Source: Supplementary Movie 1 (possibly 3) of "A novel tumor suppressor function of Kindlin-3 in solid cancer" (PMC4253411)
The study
The authors change the level of Kindlin-3, a protein that binds integrins, in human melanoma and breast cancer cell lines, and test adhesion, migration, invasion and growth.

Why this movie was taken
It is a control for comparison with Kindlin-3 knockdown cells. The film is labelled "Control-shRNA SKMEL28 cells" (human melanoma); the paper's text calls the control for movie 1 a control siRNA. Cells were transduced with CellLight Actin-RFP, so red reports actin. Single panel, live fluorescence on a Nikon BioStation, with 20x and 40x objectives used in the study. Imaging began about 30 min after plating, with one frame every 3 min for a stated 24 h; this file has only about 111 distinct images, so the span shown is unsure. No clock is visible; a small scale mark at lower left appears to read 10 µm.

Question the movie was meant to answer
How do the shape, position and actin organisation of control cells behave over time after plating?

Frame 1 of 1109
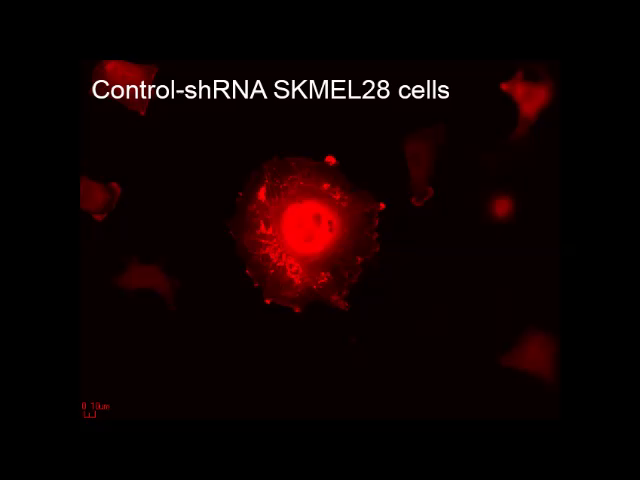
These are SKMEL28 human melanoma cells settling onto a surface, where integrins grip the substrate and link through talin and kindlins to actin. In other systems, kindlins bind integrin β tails and help talin activate them, and the resulting adhesions let actin polymerisation push the edge outward while myosin pulls on stress fibres. Motility requires adhesions to turn over and the cell to establish a front and rear. This control shows that behaviour with Kindlin-3 not deliberately silenced, as a baseline for the knockdown.

The central cell has already attached and flattened, with a broad, thin lamella on all sides of its thick middle and no clear front, so it looks spread but not polarised. It is far larger than its neighbours. Actin-RFP marks small foci along the scalloped margin, probably where protrusions or adhesions anchor the edge, and faint fibres in the lamella. Clumps and ring-like actin structures beside the cell body could be podosome-like assemblies, dorsal ruffles or actin-coated vesicles. The strong central signal is probably unpolymerised actin-RFP in thick cytoplasm around and over the nucleus. The neighbour at upper right has a nucleus darker than its cytoplasm, so the larger dark patches in the central glow may be nuclear regions that exclude the probe; the small round spots beside them may be vacuoles. Other cells probably express less probe; several are tapered or angular, and one looks compact and round, so the population is not uniformly spread.

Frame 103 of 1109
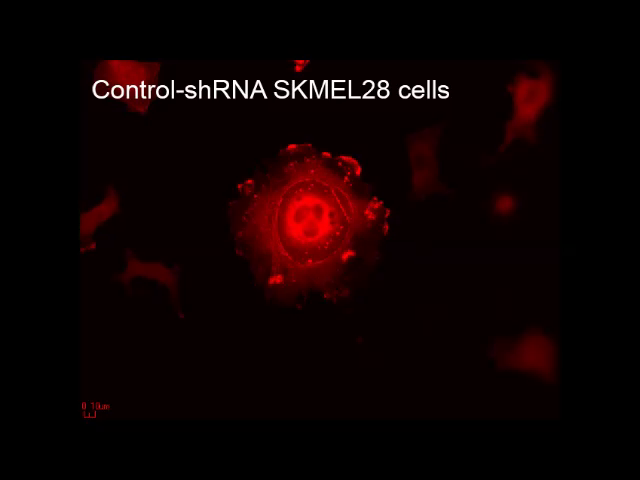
The central cell rebuilds its actin while flattening almost in place: the upper and right margins advance, the lower and lower-left ones draw in, and spread area hardly changes. The clumped network on one side of the cell body first opens into spokes radiating from it. These then give way, abruptly between two successive images, to a thin perinuclear ring that persists and gains a straight chord. The spokes may have joined sideways into contractile, myosin-bearing arcs, but a circular dorsal ruffle or a shift in focus could also explain the ring.

Actin-rich ruffles appear and vanish around the margin, now mostly on the upper and right sides. Polymerisation is probably becoming biased there, though the cell is still not truly polarised. The network's remodelling argues against stable podosomes. As the central glare shrinks, probably because the cell body thins, three large dark areas resolve inside it. Each is roughly 10 µm across, about the size of a neighbour's whole nucleus, which also excludes the probe. They are therefore probably three nuclei, or one deeply lobed nucleus, within bright perinuclear cytoplasm, and this very large cell is probably polyploid.

Several neighbours reshape too: the one at the left edge goes from rounded and ruffled to elongated, while the compact round cell stays unspread.

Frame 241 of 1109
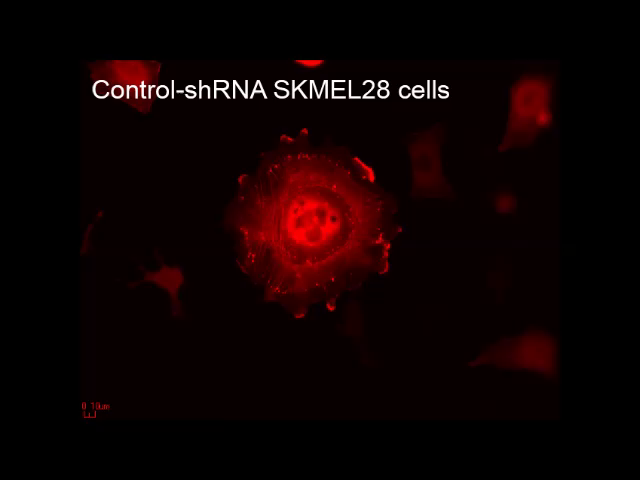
The central cell is strengthening its contractile framework while spreading further, by about a fifth in area, still without migrating. The perinuclear ring loses its straight chord early, then becomes angular, dotted and fainter as parallel actin fibres gather along one flank of the nuclei. These are probably myosin-bearing stress fibres, and the ring's gradual deformation fits a contractile arc better than a brief dorsal ruffle. Small actin foci line up inside the upper margin and at the lower left, where they could be adhesion-linked fibre ends, though no adhesion marker confirms this.

Short, actin-capped protrusions come and go around the whole perimeter, so the earlier upper-right bias was transient. Local polymerisation outpaces retraction on several sides, but no front wins. The three nuclear areas persist, while small, round dark spots beside them, now clearly separate, are probably vacuoles.

Neighbours polarise more: the left-edge cell thins to a strand, the lower-left one compacts around slender processes, and the lower-right one extends a taper. The round cell remains unspread.

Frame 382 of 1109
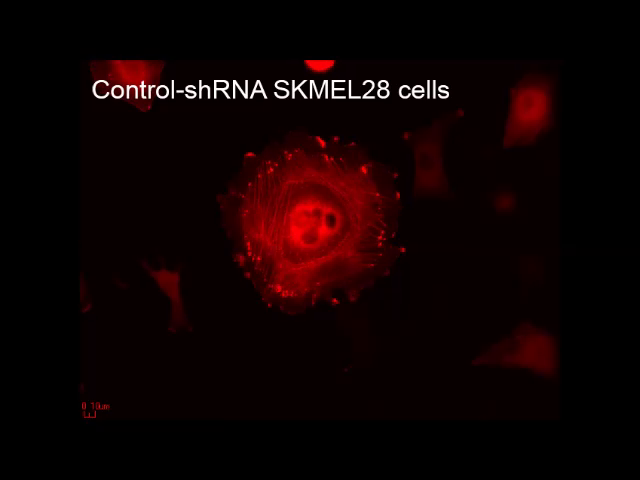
The central cell is shifting from edge ruffling toward a more organised, tension-bearing cytoskeleton, still without migrating. Actin fibres beside the nuclei become longer and more distinct, and short radial fibres appear on the opposite flank, ending in foci near the margin. Foci now line much of the periphery, consistent with adhesions anchoring the fibres. The perinuclear ring straightens into a rough triangle whose long side runs with the parallel fibres, as a contractile arc pulled taut at its corners would. The broad upper-right ruffle disappears early, leaving small, scattered protrusions, yet the spread area still grows by about a tenth.

One small dark spot beside the nuclei swells into a large oval, while those on the opposite side enlarge, appear to merge, then vanish between images. This supports fluid-filled vacuoles, possibly macropinosomes, and sets them apart from the three nuclear areas, which keep their places.

The neighbour at upper right extends two thin processes late on, and the lower-left cell becomes more elongated. The small round cell remains unspread.

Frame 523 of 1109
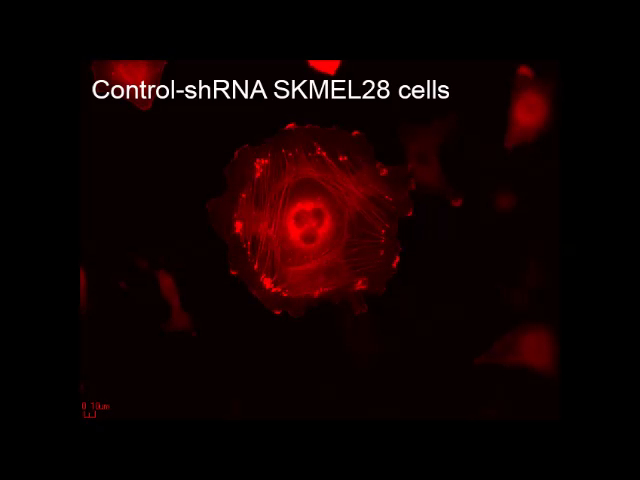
The central cell is building a braced contractile framework around its nuclei while its edge advances on almost every side, so it is anchoring and spreading rather than migrating. Its area grows by about a fifth, faster than in the previous interval. Actin fibres lengthen along the left flank, a second oblique bundle forms at upper right, and radial fibres opposite the first bundle grow longer, many ending in peripheral foci. The perinuclear triangle persists: its right side thins to a faint strand as these bundles come to frame it, but its lower side brightens late. Some arc material may be feeding into stress fibres, though not all. Beyond the foci lies a thin, actin-poor rim with short-lived ruffles, consistent with protrusion ahead of anchored fibres. Late on, several foci give way to larger clumps, perhaps folded ruffles or new adhesion-associated actin.

The large vacuole breaks up and nearly disappears, returns as a narrow slit, then vanishes, so it may have emptied in steps or been replaced by a second one. The three nuclear areas stay.

The upper-right neighbour loses its upper processes, then extends an actin-tipped one below. The cell beyond it ruffles successively at different ends, without settling on a front.

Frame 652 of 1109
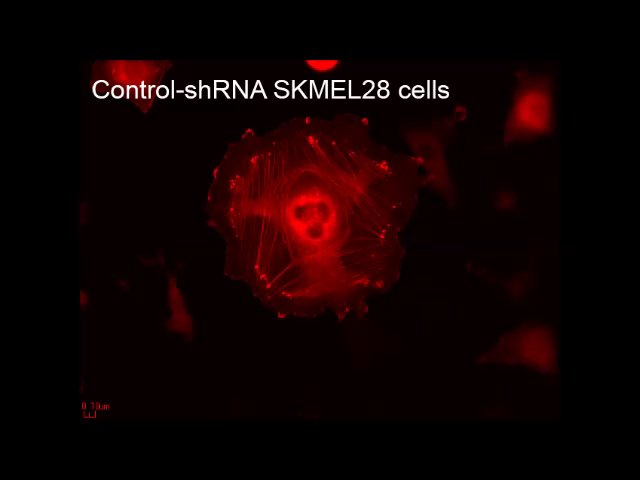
The central cell now separates a durable load-bearing framework from a restless edge, still spreading, by about an eighth in area, without migrating. The fibre ends in the lower-left row and the right-hand cluster persist throughout, which fits adhesions under steady tension. Actin clumps elsewhere appear and disperse within the interval, first at the bottom and left, later at the upper left, top and upper right. Such turnover favours folded ruffles or macropinocytic actin over new adhesions.

The perinuclear arc remains distinct beside the stress fibres, and its faint right side sharpens again, so it is not simply dissolving into them. One corner is drawn into a cable ending at a lower-left focus, so the arc may be pulling on an adhesion. Left-flank fibres become more distinct and separated, while hazy actin-RFP fills wedges between bundles, perhaps thicker cytoplasm channelled there.

The thin rim advances at the upper left and upper right, where it meets or overlaps the neighbour. At the lower margin the cell keeps two short, actin-tipped fingers. The neighbour retracts its lower actin-tipped process, briefly regrows one, then shows an actin-rich tip at its opposite end, so its polarity remains unstable.

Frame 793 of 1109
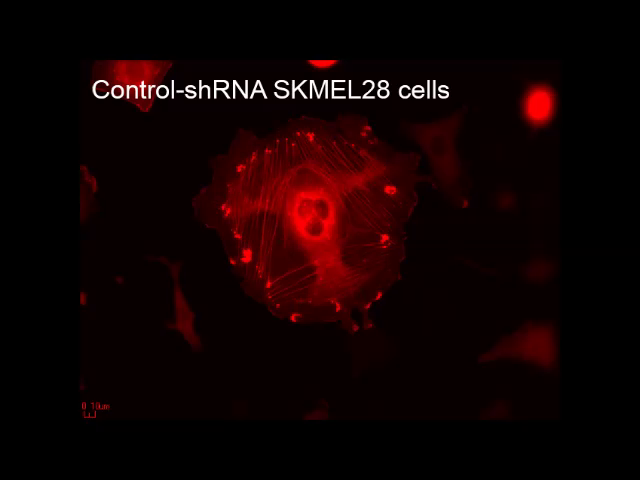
The central cell keeps its braced framework while its edge samples in several directions and net spreading slows to about 5% of its area. Fibres on the left flank and upper right become crisper, many ending in foci along the upper arc. The lower-left anchor persists, but the cable from the perinuclear arc is lost early and the arc's lower part fades, leaving a vault over the upper side of the nuclei; the cell has probably shifted tension to the fibre fan still ending there. Hazy actin-RFP narrows into wedges between bundles, as if thicker cytoplasm were confined there. The thin left edge pushes out beyond its fibre ends while one lower-left corner draws in, so the cell still has no dominant front.

Peripheral actin clumps repeatedly appear as rings or crescents, strengthening the case for ruffles closing into macropinocytic cups, though uptake is not shown. A dark spot over the left nuclear area deepens, then vanishes between two images, probably another vacuole emptying.

The adjacent neighbour shortens its upper process, ruffles at its lower end, then tapers there. The far-upper-right cell rounds up abruptly, between two successive images, probably entering mitosis; detachment or death are alternatives, as chromosomes are unlabelled.

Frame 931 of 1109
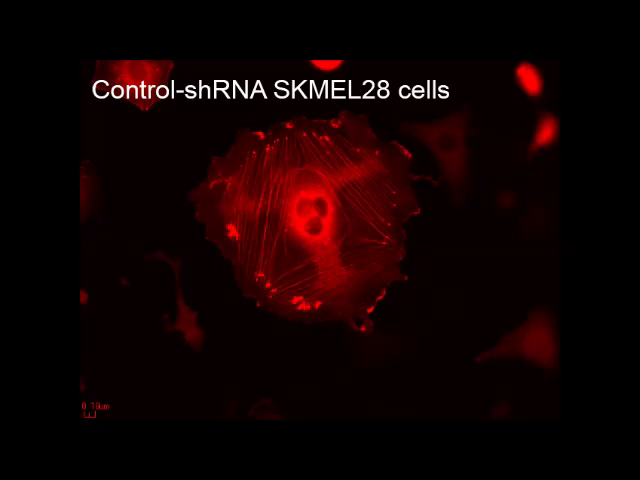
The far-upper-right cell completes a division, which settles the earlier question in favour of mitosis over death or detachment. It elongates, narrows at its middle into a dumbbell, then resolves into two bodies joined by a tapering bridge that fades. An actomyosin ring drives such furrowing in animal cells, but the blurred actin-RFP hides it here, along with final abscission. The lower daughter tapers at one end, perhaps beginning to re-attach, while the other stays compact.

The central cell remains braced in interphase, its three nuclear areas intact. Its three fibre bundles now form a rough triangle around them, two converging on a persistent right-hand focus, probably a shared, loaded adhesion. The perinuclear vault stays distinct as the left-flank fibres sharpen. Peripheral crescents and clumps keep forming and dispersing around them. At the lower margin, its two fingers join at their tips around a small cell-free gap, so local protrusion can close a loop without moving the cell.

A thin process from its right edge persists and reaches the neighbour, perhaps a probing protrusion or retraction fibre. That neighbour loses its lower actin-rich tip and briefly ruffles elsewhere, still without stable polarity.

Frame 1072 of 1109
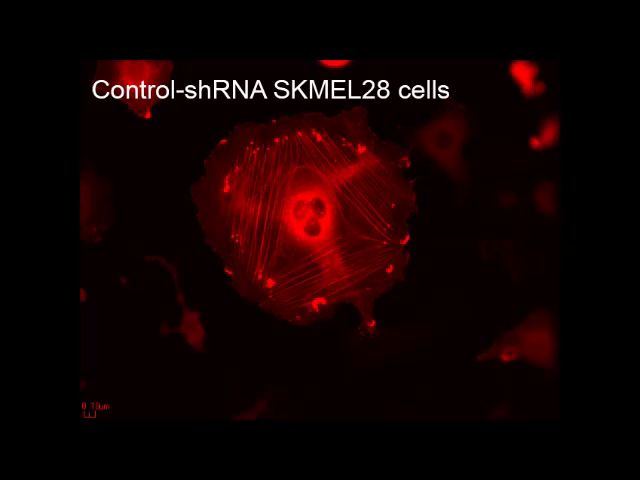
The central cell holds its triangular stress-fibre frame under probable myosin tension while part of its lower-right margin pulls in by several micrometres. The looped fingers there lose one arm, which thins to threads and goes, and the other is left as a short stalk with an actin-rich tip. Membrane drawing back around a site that still grips the substrate would explain this most simply. The fibre bundle just inside becomes more distinct, so local contractility may have risen. The lower-left and right-hand fibre ends and the vault over the nuclei persist. Actin crescents and rings still form and disperse at the periphery, and the thin process toward the neighbour is lost late, favouring a temporary probe or tether.

A cell at the left edge broadens and builds a curved actin ruffle at its lower margin, then loses it. Late on, both daughter cells become lobed and irregular, probably early post-mitotic re-spreading, though blebbing is possible in such blurred cells. The lower-right neighbour forms an actin ring within its taper, consistent with a macropinocytic cup.

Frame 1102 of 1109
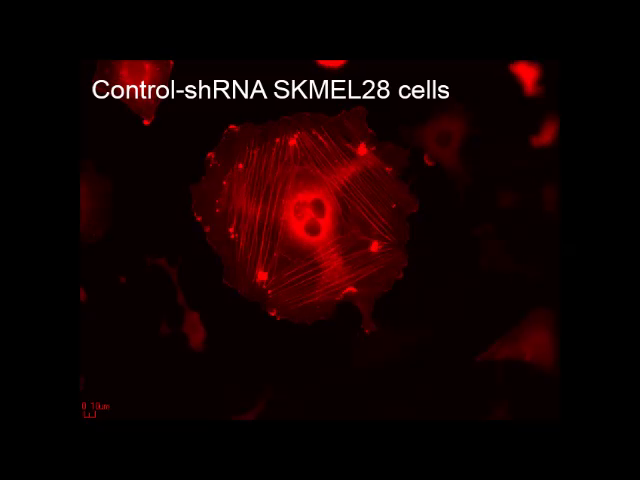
The central cell ends with a stable contractile frame and rapidly turning-over actin at its edge. All three fibre bundles hold their places while nearly every bright clump changes, some between successive images, or within minutes if the stated 3-minute interval applies. At the bottom, a crescent becomes a streak, then two rings, then one crescent, which fits repeated ruffling and cup formation better than adhesion assembly.

The lower-left clump dwindles and reforms, while a new one builds over the right-hand fibres, inward of the earlier focus. I therefore overread the bright foci there as persistent adhesions: the steady fibre ends are better evidence of anchorage. The trailing stalk stays after its tip loses actin signal, so that tip was probably a ruffle, not the grip itself.

The lower-right neighbour's ring vanishes early, by closure or collapse. The lower daughter smooths into a crescent, so its lobes were short-lived, as blebs or tentative protrusions would be. Overall, this control cell spread and braced itself without migrating.

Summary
SKMEL28 cells grip the substrate through integrin-based adhesions, push their edges out by actin polymerisation and brace themselves with contractile stress fibres. At frame 1 the central cell is attached but lacks a front, with clumped actin beside its cell body. By frame 241 (about 1.2 h, if each distinct image is 3 min) that actin has become a perinuclear ring, and fibres gather along one flank. By frame 652 (about 3.2 h) long bundles surround three dark areas, probably nuclei, and by frame 931 (about 4.6 h) the bundles form a triangle that holds to frame 1102 (about 5.5 h). Small protrusions and actin clumps turn over at the margin throughout. Outward steps exceeded retractions, so the spread area roughly doubled, mostly between frames 103 and 652, then levelled off, while the nuclei shifted less than about 10 µm. Late on, part of the lower-right margin withdrew, leaving a stalk. Neighbours changed shape without settling on a front, and one rounded up and divided between about frames 760 and 860. These times are conditional, because 111 images at 3 min cover 5.5 h, not 24 h. Rounding to separation took about ten images, or 30 min at that interval, which is plausible for mitosis.

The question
The movie answers this partly. For the central cell the answer is clear: it became larger and flatter without polarising, stayed in place, and replaced clumped actin with ordered stress fibres while its edge kept remodelling (frames 1, 241, 652, 931 and 1102). It is an unusual cell, however, much larger than its neighbours and probably multinucleate, so it may not represent control behaviour. The neighbours were dimmer, blurred or cut by the field edge. They elongated, retracted or broadened, and the small round cell never spread. Adhesions and Kindlin-3 were not labelled, so fibre anchorage is inferred. In the companion knockdown movie one bright cell, with two dark nuclei, moved roughly 60 µm over the same number of images. That fits weaker anchorage, but it is one cell against one; a conclusion about Kindlin-3 needs many tracked cells.

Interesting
1. The central cell's three bundles frame its nuclei, and hazy actin-RFP fills wedges between them (frames 652–1102). Balanced pulling could hold the nuclei central and prevent a front forming. The pattern is clear; the mechanism is a guess. Traction force microscopy, or laser-cutting one bundle, would test whether the nuclei shift or a front appears.

2. Peripheral actin repeatedly formed rings and crescents, and dark vacuole-like spots beside or over the nuclei grew and vanished, mostly before frame 523 and once more by about frame 720. The cell may be taking up fluid by macropinocytosis. I am moderately confident of cup-like ruffles, but less so of uptake or a link to the vacuoles. Fluorescent dextran, with and without EIPA, would test this.

3. The central cell has three dark areas, each about as large as a neighbour's nucleus, and covers roughly eight times the area of the largest whole neighbour at frame 241. It is probably a multinucleate or lobed-nucleus polyploid cell; tumour-derived lines contain such giant cells, often with several nuclei (PMC5923373). Its size may explain its broad, stationary shape better than Kindlin-3 status or its brighter probe does. I am fairly confident of the nuclei, less so of the cause. A DNA stain, and tracking cells by nuclear number and probe level, would separate these.

